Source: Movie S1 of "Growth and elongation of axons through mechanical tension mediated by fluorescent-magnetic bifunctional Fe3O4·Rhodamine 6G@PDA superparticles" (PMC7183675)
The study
The authors make superparticles (FMSPs) of Fe3O4 nanoparticles with the dye Rhodamine 6G, coated in polydopamine. They test how cultured neural cells take up and tolerate them, and what the particles do to neurites and axons with and without a magnet beside the dish.

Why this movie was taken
It belongs to the cytotoxicity tests. It films live PC12 cells (rat adrenal pheochromocytoma line, used as a neuronal model) after incubation with FMSPs. Green is FMSP fluorescence; the grey image is transmitted light. Single panel, 70 frames, scale bar 50 µm. White arrows were added by the authors to point out cells of interest. The particle dose, the frame interval and the total time are not given for this movie, and no magnetic field is mentioned for it. The paper does not explain the pale outlined lines and numeral-like shape, probably dish markings, or the black specks.

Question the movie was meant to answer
How do PC12 cells carrying the particles behave over time, in number, shape and processes?

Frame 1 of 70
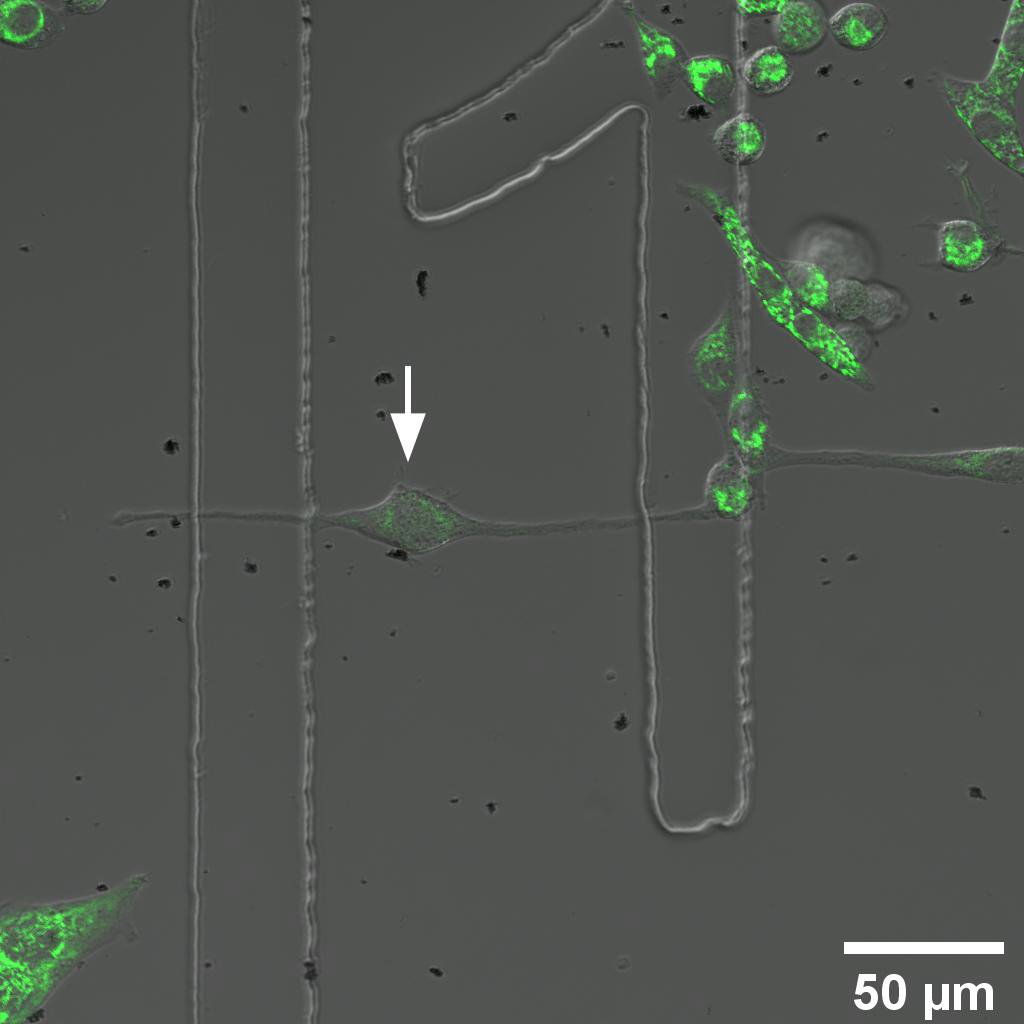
PC12 cells are chromaffin-derived tumour cells that keep dividing but can also extend neurite-like processes, built on microtubule bundles and tipped by actin-driven growth cones. Here they have been incubated with FMSPs, and the movie asks whether the loaded cells can still adhere, divide and remodel their processes. In other cells, particles of this kind usually enter by endocytosis and collect in endosomes and lysosomes. The FMSP signal fits uptake: in the spread cells it is granular and fills the cytoplasm around dark, nucleus-like ovals. Some of it looks thread-like, however, and free Rhodamine 6G, a lipophilic cation, can accumulate in mitochondria, so the signal alone does not prove intact particles.

At the start, the cells are in mixed states. The arrowed cell is well attached and bipolar, with two thin processes each roughly 70 µm long, one reaching a rounded neighbour; its FMSP signal is weak and mostly in the soma. Other spread or spindle-shaped cells carry much more signal yet remain flattened, so a heavy load does not by itself prevent adhesion. Several round cells are also bright, probably because their cytoplasm is compact. Rounding could mean weak adhesion, mitosis or damage, and one frame cannot tell these apart. The black specks may be particle aggregates outside cells.

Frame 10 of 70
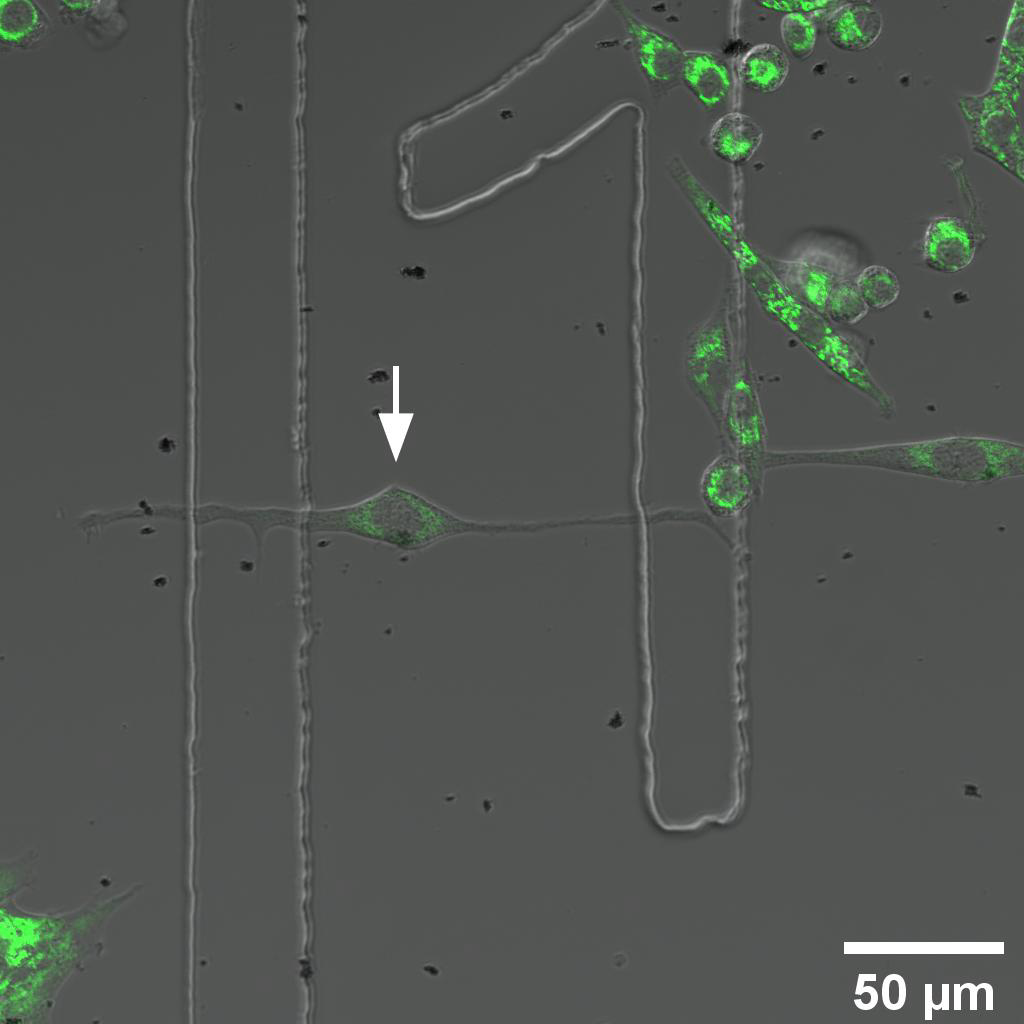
The loaded cells are still remodelling their cytoskeleton, so uptake has not stopped protrusion. The arrowed cell lengthens its leading process, on the side away from the cluster, by roughly 8 µm and puts out a short side branch from the shaft. Its opposite process now bends past the rounded neighbour, so that cell was probably not its endpoint. This pattern fits actin-driven exploration, with microtubules probably following to stabilise the new length.

The heavily loaded spindle cell stretches at both ends and becomes more slender, while its FMSP-positive granules shift within the cytoplasm, as vesicles or organelles would. The neighbour with the long horizontal process brings its soma toward the cluster, which looks like nuclear translocation along an anchored process.

Not every cell is extending. One round cell loses a side process, and the large cell at the lower edge pulls part of its margin inward. A round cell in the clump briefly becomes ruffled, then smooth; whether this is blebbing or recovery is unclear. No division is visible.

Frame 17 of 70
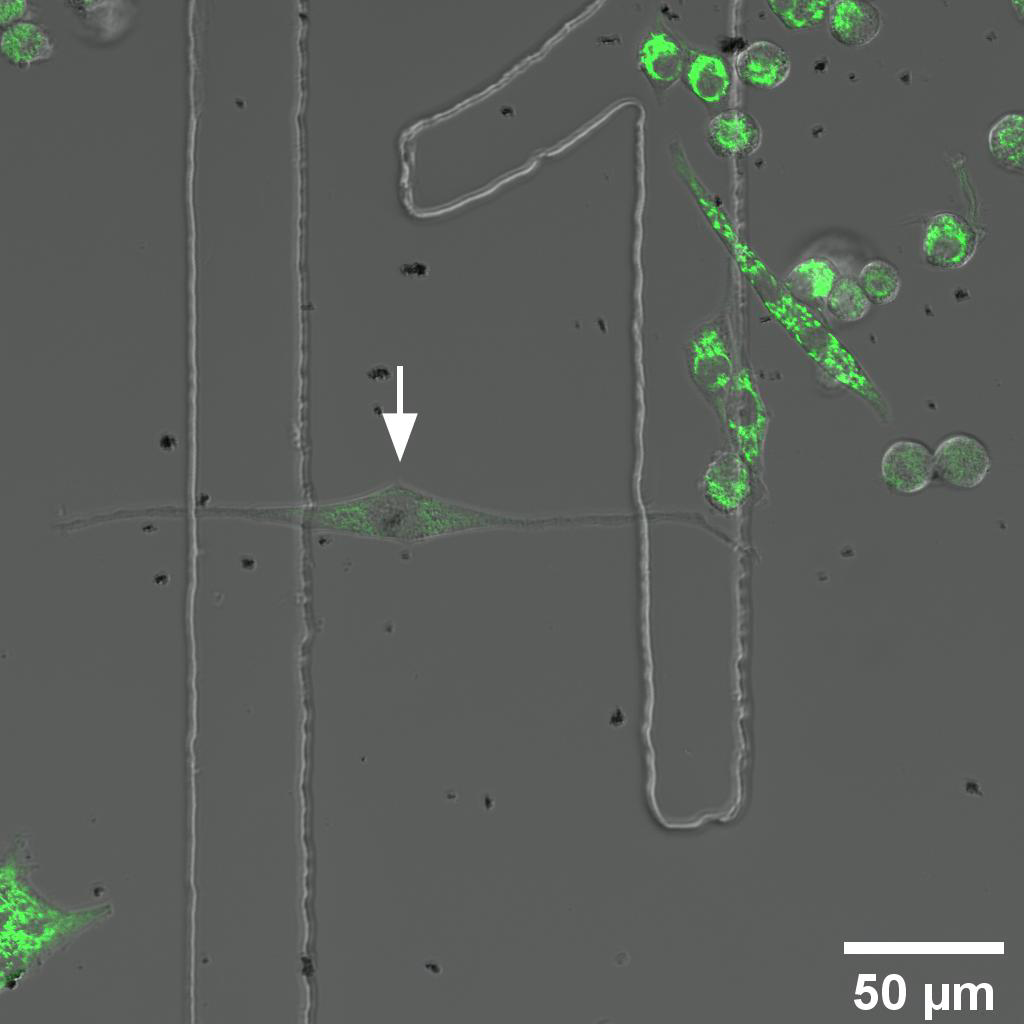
A particle-carrying PC12 cell completes a division: the neighbour that had a long process toward the cluster gives it up within one frame, rounds into a sphere about 20 µm across, elongates, and pinches into two similar daughters, still touching at the cleavage site. Furrowing takes about two more frames. This is the sequence expected when mitotic cells loosen adhesions and raise cortical tension, then a contractile actomyosin ring cuts the cell in two. Both daughters carry faint, finely dispersed FMSP signal of similar strength, suggesting that the load is shared out.

A more brightly loaded cell probably divides at the same moment. At the upper left corner, a spread cell with a bright FMSP ring around its nucleus-like oval becomes a smooth sphere with dispersed signal, then two smaller FMSP-bright cells with a cleft between them. The frame edge hides part of this, but a heavier load seems compatible with mitosis.

The arrowed cell withdraws its side branch almost at once, while its leading process gains roughly another 8 µm, so the main shaft persists where the branch does not. Granules spread toward its process bases. The spread cell at the right edge gives way to a round one, possibly pre-mitotic, but rounding alone cannot show that.

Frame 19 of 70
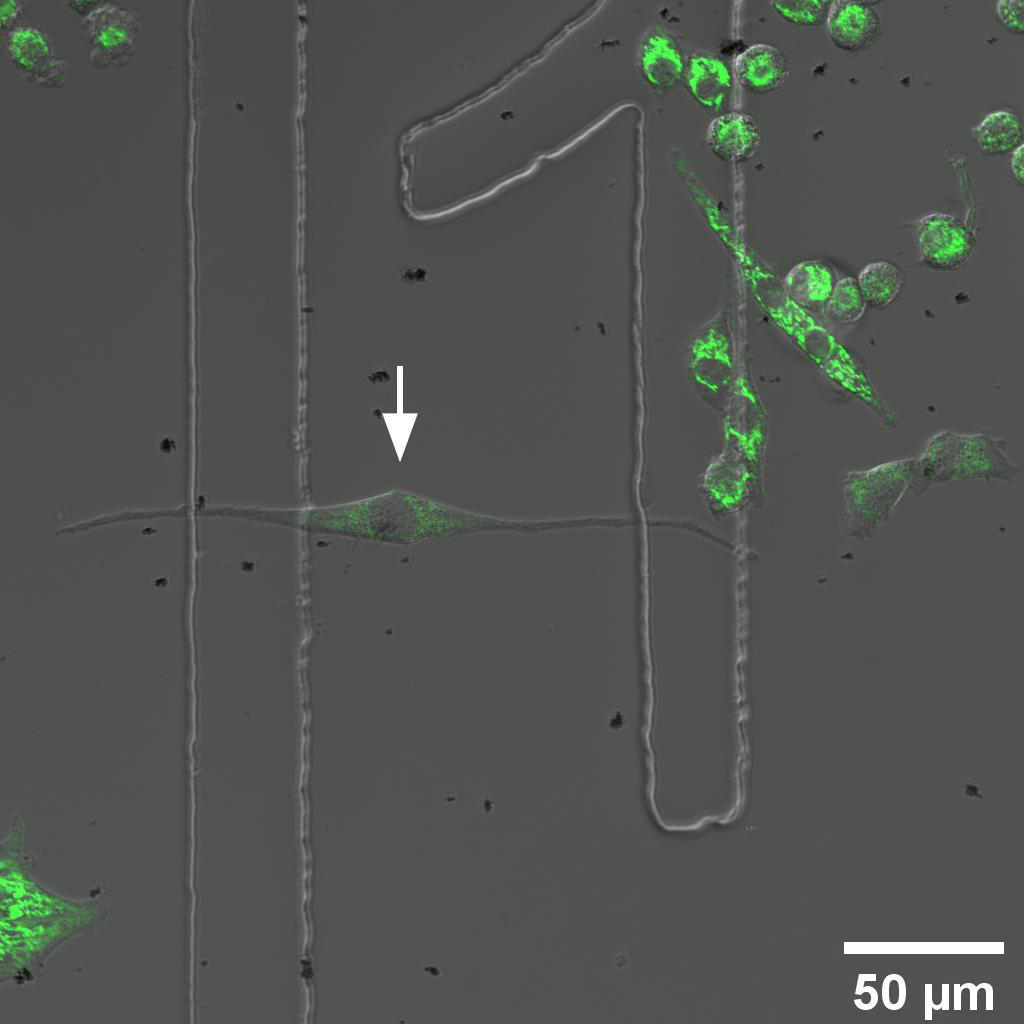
The two new daughters leave mitosis and re-adhere, so this lightly loaded cell finishes division with attachment machinery intact. Within one frame each pushes a thin, irregular sheet outward from its far side, and by the next both are flat and angular; the pair's span grows from about 34 to 54 µm. Falling cortical tension, with Rac- and Arp2/3-driven actin and new integrin contacts, probably powers this spreading. A narrow connection persists, probably an intercellular bridge awaiting abscission, and opposite-sided spreading would put it under tension. FMSP signal remains weak and similar in both.

The arrowed cell keeps both long processes almost unchanged.

Near the upper left corner, two loaded cells show bleb-like protrusions. One is the visible daughter of the corner division, so its blebs probably belong to mitotic exit, when the cortex is still contractile. The other has just come down into focus from a blurred body above the plane; its blebs could mean early apoptosis or settling, since viable cells also bleb. At the right edge, the cell that had just rounded gives way within one frame to two smaller ones with similar FMSP signal, probably another division, though the frame edge hides part of it.

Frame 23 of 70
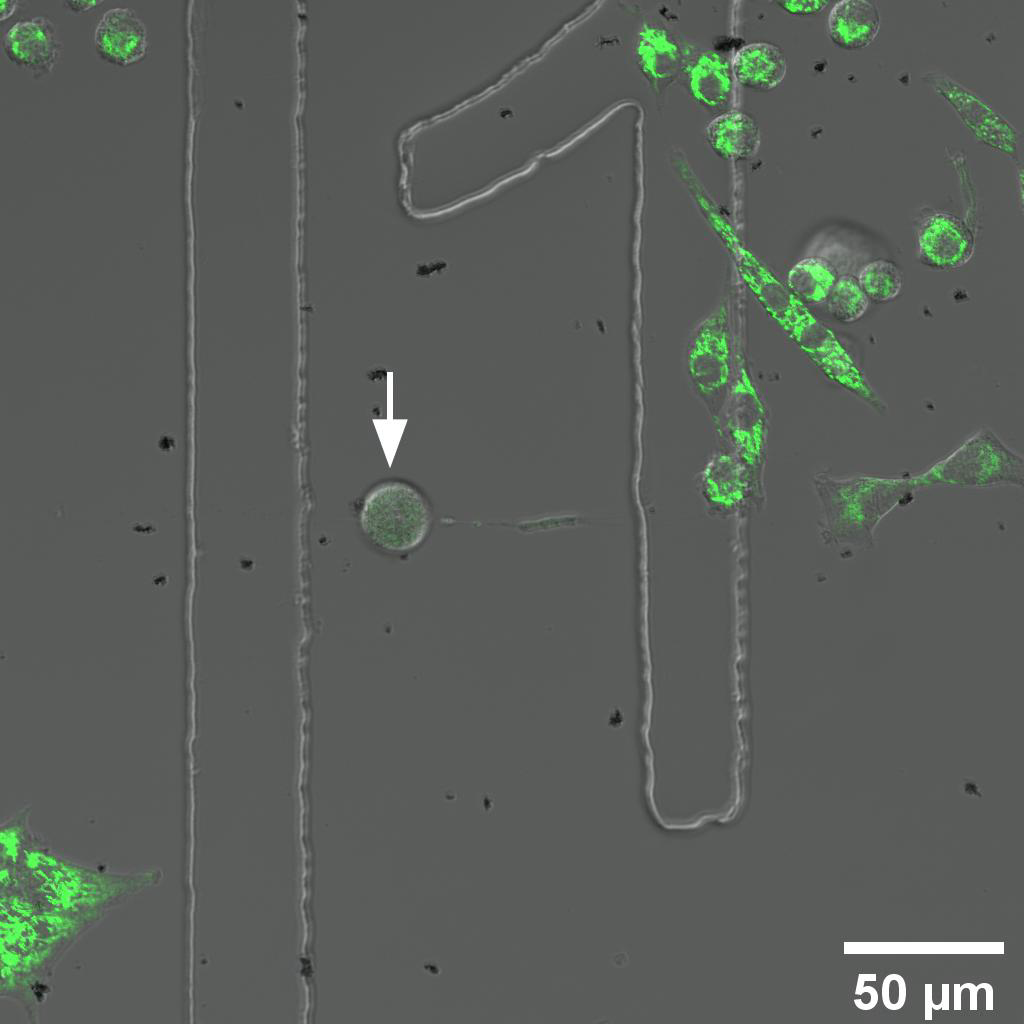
The arrowed cell dismantles its bipolar shape and rounds up, probably to enter mitosis. Its leading process, on the side away from the cluster, collapses by about 70 µm within one frame while the soma swells; by two frames later the cell is a smooth sphere about 21 µm across. Its FMSP granules become evenly dispersed and the nucleus-like oval disappears, much as in the neighbour that divided. Toxic detachment is less likely without blebs, but only cleavage would settle it. Both processes leave thin strands on the dish, very faint on the far side and carrying a swollen, FMSP-positive remnant on the cluster side. These are probably retraction fibres, which in other cells stay anchored and can guide respreading.

The earlier daughters keep spreading apart. Their narrow neck broadens and fills with FMSP granules by the last frame, so their cytoplasm is probably still connected. The heavily loaded lower-left cell extends its process by about 16 µm. The upper-left cells lose most of their blebs, weakening the apoptosis reading. At the right edge, a round cell respreads, supporting division there. The pale dome beside the three-cell clump has been present since the first frames, so it is probably a rounded cell lying above focus rather than a new membrane blister.

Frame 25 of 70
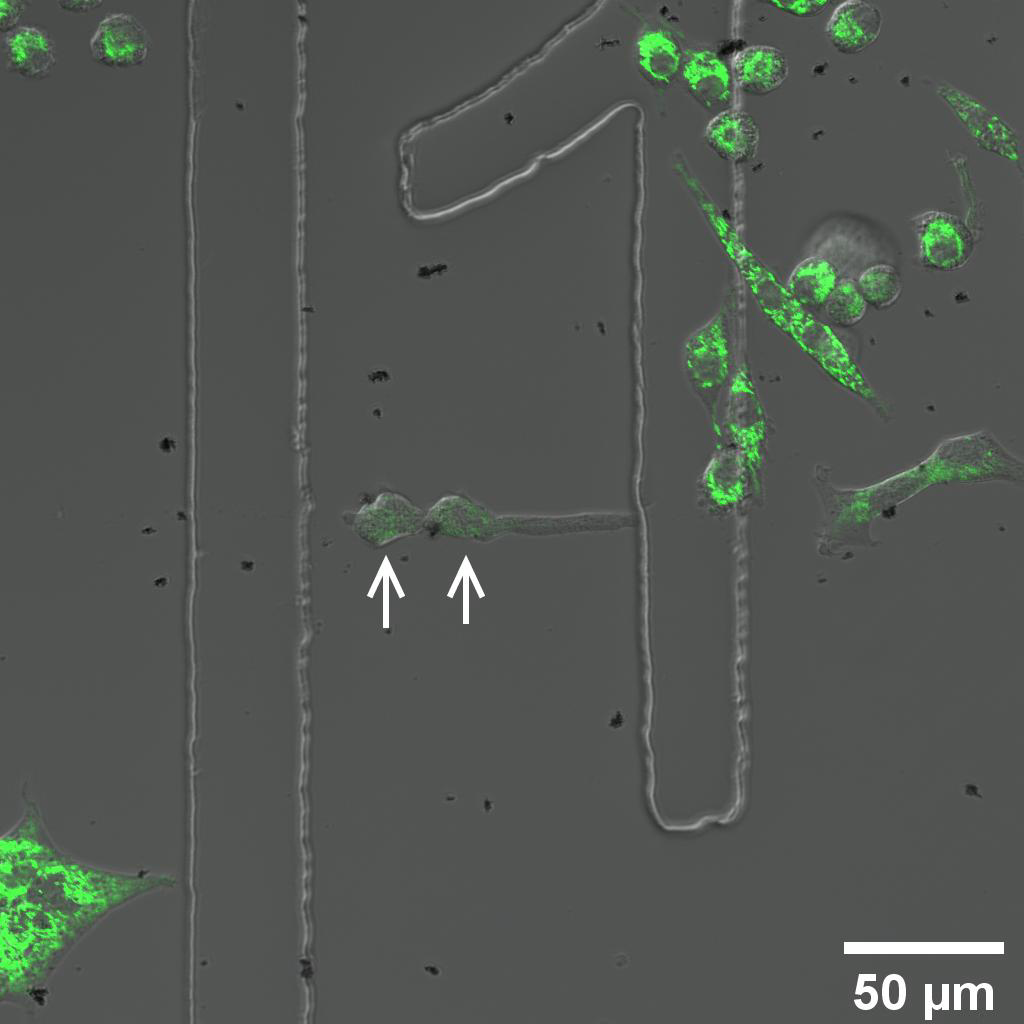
The arrowed cell completes cytokinesis, confirming that its rounding was mitotic. One frame after the sphere it is two daughters about 16 µm across, presumably separated by an actomyosin ring, with similar, dispersed FMSP signal. It is the second clear division of a lightly loaded cell; only the partly hidden corner division speaks for heavier loads.

Respreading is rapid but unequal. The daughter facing the cluster first ruffles along the parent's leftover strand, then fills that track with a continuous process about 45 µm long, apparently absorbing the swollen remnant. Its sister makes only a short sheet on the opposite side. This fits retraction fibres acting as a memory of the parent's shape, as shown in other cells (PMC7614879): their retained adhesions probably anchor new actin and membrane.

The earlier division now appears to be reversing. The neck between those daughters has widened into a broad arm, and the FMSP-free, nucleus-like oval of the daughter nearer the cluster leaves its spread sheet and enters the arm. A nucleus could not pass through a sealed bridge, so cytokinesis probably failed to finish and the bridge reopened; overlap of two separate cells is the less likely alternative.

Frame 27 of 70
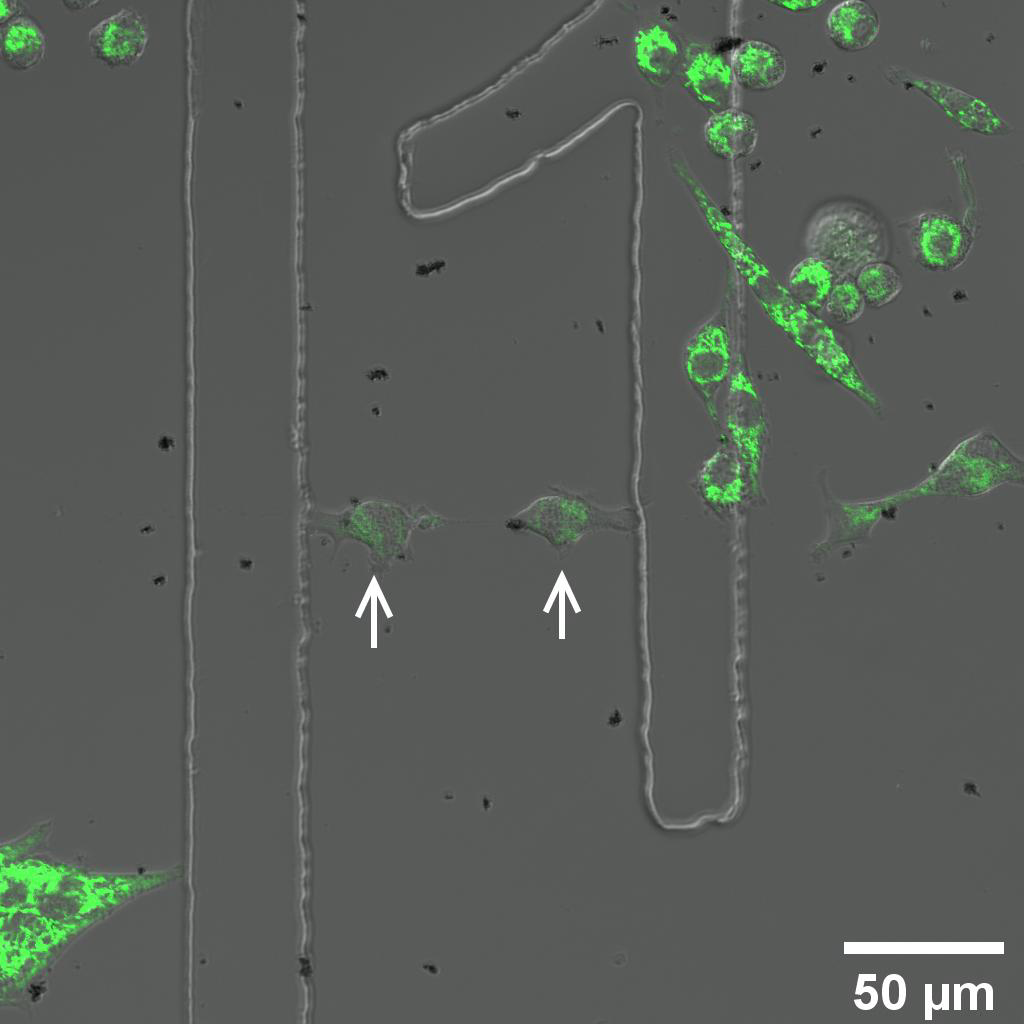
The newly divided pair separates mainly because one daughter migrates. The daughter facing the cluster moves its soma about 30 µm toward it, mostly in the first frame, while the far end of its inherited process stays put and the process shortens. This looks like translocation toward an anchored process, probably driven by actomyosin. Its sister stays in place and spreads a broad, irregular sheet. The link between them stretches into a beaded strand, then a barely visible thread, consistent with late abscission, though severing is not resolved. A black aggregate travels with the moving daughter's rear, so it is probably stuck to the cell.

The earlier pair does the opposite. The inner daughter's nucleus-like oval passes through the broad arm and into its partner's soma, which by the last frame holds two FMSP-free ovals inside one outline. The arm then narrows, leaving the inner sheet without an oval. This looks like a binucleate cell formed by late cytokinetic regression, although the frame edge and the lack of a membrane label leave some doubt.

The pale dome comes into focus as a large rounded cell about 25 µm across with dispersed FMSP granules and no clear nucleus-like oval, so it may be in mitosis.

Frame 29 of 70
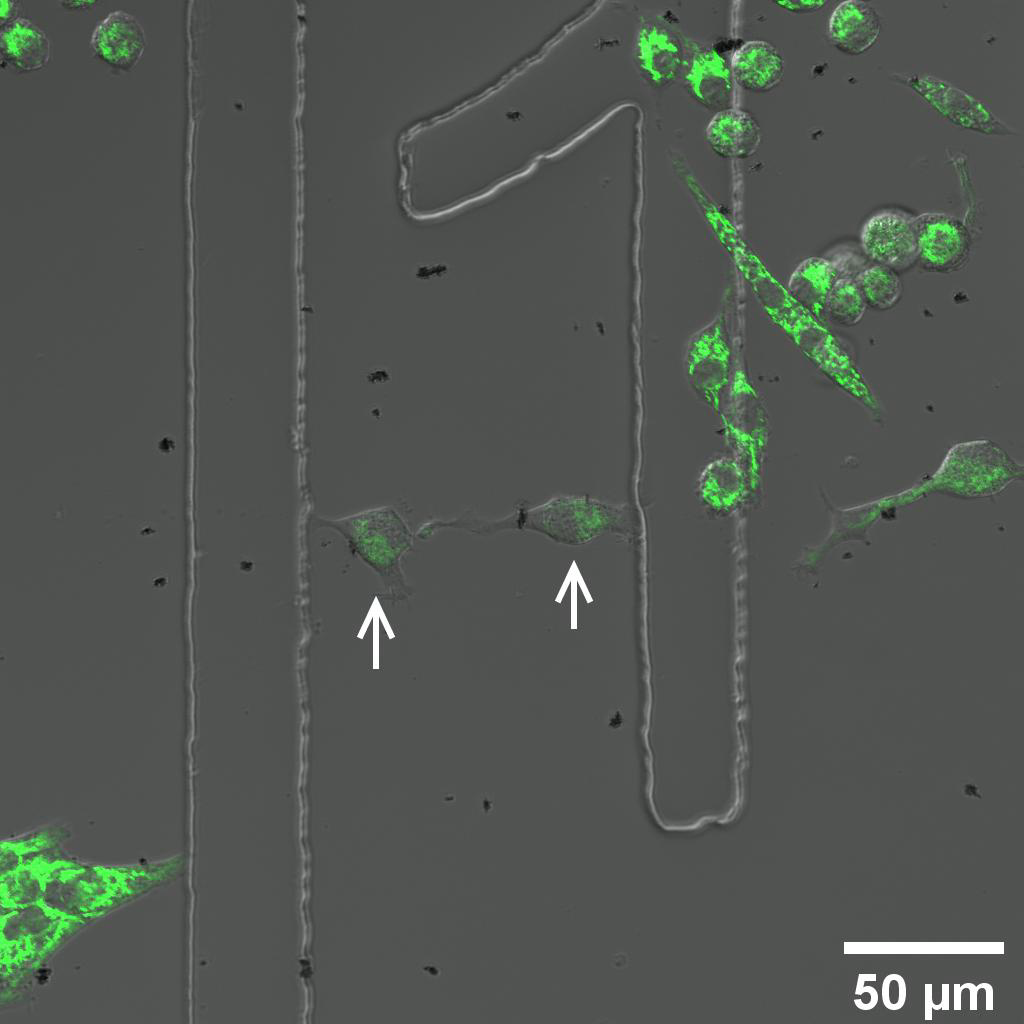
The newly divided cells now rebuild separate polarity. The far daughter narrows the broad sheet on its outer side into a thin process and pushes a new, ruffled protrusion sideways, about 10 µm further than before, probably through local actin assembly. Its sister slows down, rounds slightly, then flattens again and fills the thread behind it with a continuous process reaching the FMSP-positive swelling. That return along the old track weakens my late-abscission reading: the cells may still be joined, or simply in contact.

Beside the clump, the large rounded cell is replaced within one frame by a smaller sphere, about 18 µm across with dispersed FMSP, and a blurred body behind it. Division with one daughter above focus is plausible, but no furrow is seen and sideways movement could explain it.

Near the right edge, the soma that received the second nucleus-like oval becomes smooth and rounded and fills with FMSP granules, while the former inner daughter shrinks to a forked process with no oval of its own. The pair now behaves as one cell, which fits failed cytokinesis better than two daughters in contact.

